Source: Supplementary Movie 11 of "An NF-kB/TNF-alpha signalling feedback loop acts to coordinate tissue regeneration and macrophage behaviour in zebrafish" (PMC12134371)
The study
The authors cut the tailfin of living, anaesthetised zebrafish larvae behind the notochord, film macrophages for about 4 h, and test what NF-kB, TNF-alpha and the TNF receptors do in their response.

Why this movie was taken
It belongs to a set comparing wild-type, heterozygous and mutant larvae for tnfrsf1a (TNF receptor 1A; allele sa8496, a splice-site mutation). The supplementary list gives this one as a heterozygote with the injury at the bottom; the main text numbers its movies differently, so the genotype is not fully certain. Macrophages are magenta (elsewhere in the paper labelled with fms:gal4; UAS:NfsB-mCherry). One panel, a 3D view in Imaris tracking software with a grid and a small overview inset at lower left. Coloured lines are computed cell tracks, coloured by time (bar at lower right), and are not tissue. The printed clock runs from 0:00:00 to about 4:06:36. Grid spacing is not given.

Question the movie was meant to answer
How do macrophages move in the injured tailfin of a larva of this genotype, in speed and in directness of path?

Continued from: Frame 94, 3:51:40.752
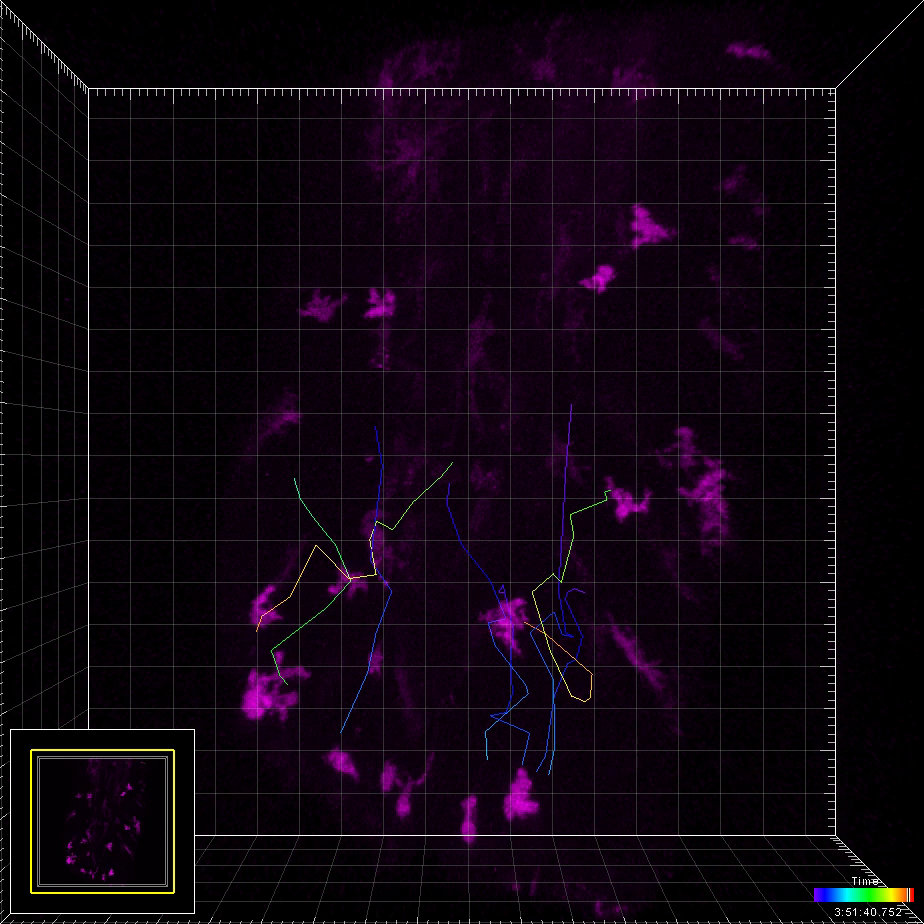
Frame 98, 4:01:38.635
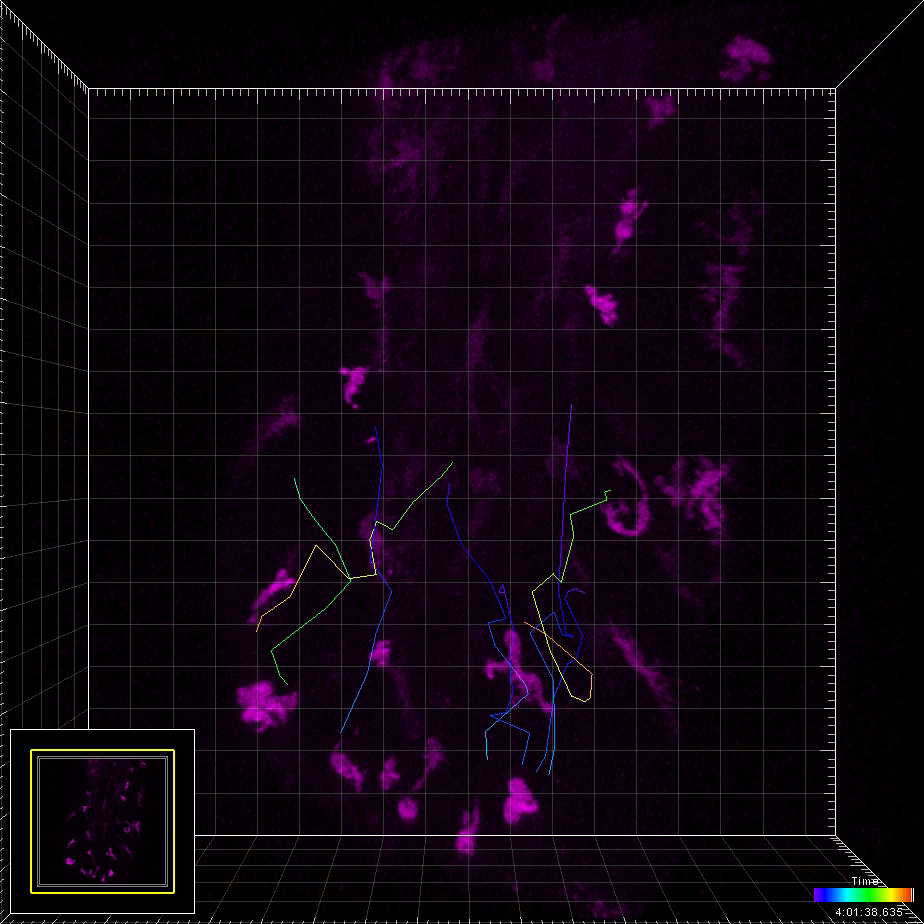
Recruitment is continuing: macrophages are arriving and advancing four hours after filming began. Two cells are now more prominent at the trunk end. On one flank, the brighter of two proximal macrophages crawled almost two grid squares distally while its fainter neighbour apparently moved inward. Opposite them, one cell advanced about half a square and another elongated slightly trunkward, so the response remains uneven.

The many-armed midline macrophage stretched and shifted about a square distally, then became forked; two overlapping cells remain possible. The cell leaving the rounded-pair flank probably continued inward and distally, shortening as its rear caught up. That pair withdrew its arms without travelling, suggesting local sampling. Another flank macrophage curled into a hook, perhaps bending around an unseen obstacle.

Nearest the cut, cells mostly reshaped, and no tracking spot records these moves.

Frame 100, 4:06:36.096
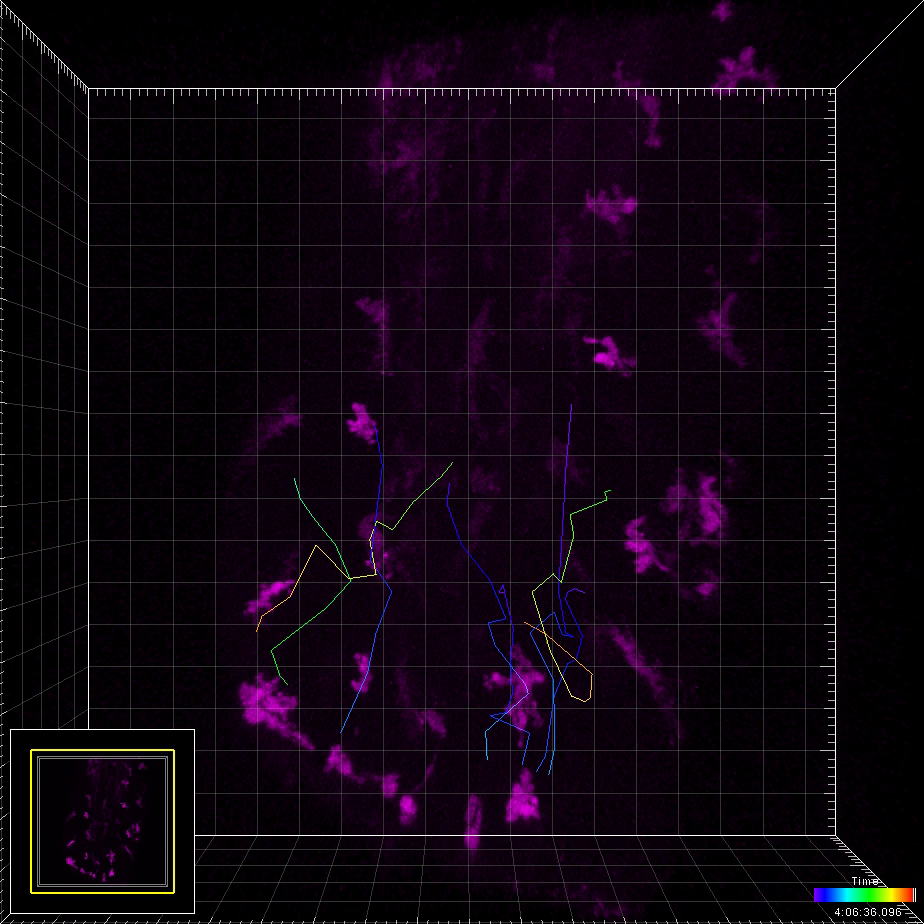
Macrophages are still being recruited as filming ends: on each flank one proximal cell crawled about a grid square distally, and another labelled cell appeared at the trunk end. Nearby, one elongated cell instead spread sideways with little progress. The hooked macrophage gathered into a compact body roughly a square farther distally, so its curve was a passing shape and needs no fixed obstacle. The branched group beside it partly opened up, and a small body now lies distal to it, either a separated cell or a fragment.

Near the cut, the rounded pair sent a long process inward toward its neighbours, while a thin strand links two others; touching or depth overlap is possible. These cells form a loose arc that follows the ragged, oblique stump edge, most of them about one to 1.5 squares inside it, and are mostly reshaping. They are therefore lining the wound margin and not stalled far from it.

Overall, the five early tracks are fairly direct (net distance 0.74 to 0.95 of path length) and the three later ones less so (0.39 to 0.79), but they sample few cells, and one larva cannot reveal a receptor effect.

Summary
Macrophages in this cut fin appear to respond in two overlapping modes: recruitment from proximal tissue, and local searching near the wound. At 0:00 they were scattered, with only a few rounded cells near the cut. During the first 47 minutes several polarised and crawled distally, some covering four or five grid squares, consistent with attraction to unseen damage signals. From about 1:00 leading cells slowed, overlapped and re-branched. By 1:27 one had crawled about three squares back toward the trunk, but it stopped, turned round and had regained most of that distance by 2:07; later retreats (about 2:29 and 3:26–3:34) were also mixed with renewed distal travel. Proximal cells reversed at times too, so the two modes are not strictly separated by position. Labelled area in the distal fin roughly doubled by 1:00, reached about 2.5 times its starting value by 3:04 and then levelled off, although new labelled cells still appeared from the trunk at 4:06. By then the cells nearest the cut formed a loose arc along the ragged stump edge, most about one to 1.5 squares inside it. Accumulation therefore increased without the cells settling into a fixed cluster.

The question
Partly answered. Macrophages in this larva move distally overall, but in bouts of crawling, pausing, re-branching and turning. Read from the drawn paths, the five early tracks have a net-to-path ratio of about 0.74 to 0.95 and the three later ones about 0.79, 0.75 and 0.39. Speeds overlap: about 6 to 13 grid squares per hour early, 7 to 9 later. So directness falls more clearly than speed, mainly through one track that loops back. Elsewhere, too, macrophages close to a tail wound are less directed than distant ones, though also slower (PMC7917198). The tracks cover few cells, miss the 1:27 retreat, and sometimes pass through overlapping cells whose identities may have switched. Absolute speed cannot be given, because grid spacing is unstated, and images renew only about every six minutes, so short turns are lost. Fixed landmarks also creep distally by up to about 1.2 squares over the film, too slowly to explain the crawling. With an uncertain genotype and one larva, the movie cannot show any tnfrsf1a dosage effect; in other work tnfr1 knockdown spared recruitment at 3 h and lowered macrophage numbers from 6 h (PMC5596562).

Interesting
First, macrophages near the cut turn trunkward and then often stop or return (1:27 to 2:07, 2:29 to 2:51). This could be search around a weak cue, or brief desensitisation. I am fairly sure of the reversals, unsure of the cause; photoconverting single cells and imaging faster, with chemokine or hydrogen peroxide signalling blocked, would test it.

Second, macrophages end in a loose arc just inside the oblique stump edge (4:06), although an earlier row broke up by 3:04. The wound margin itself, mutual spacing or chance could explain it. Confidence in the position is moderate, in the cause low; mark epidermis and matrix, film longer, and compare spacing with simulated random positions.

Third, small bright particles in the stump tip at 0:00 shift together with the tip, dim gradually and are mostly faint or gone by 1:27. No labelled macrophage body reaches most of them, so fading or depth change fits better than uptake by these cells, though unlabelled phagocytes remain possible. A cell-death dye with phagosome imaging, with and without macrophage depletion, would distinguish these.

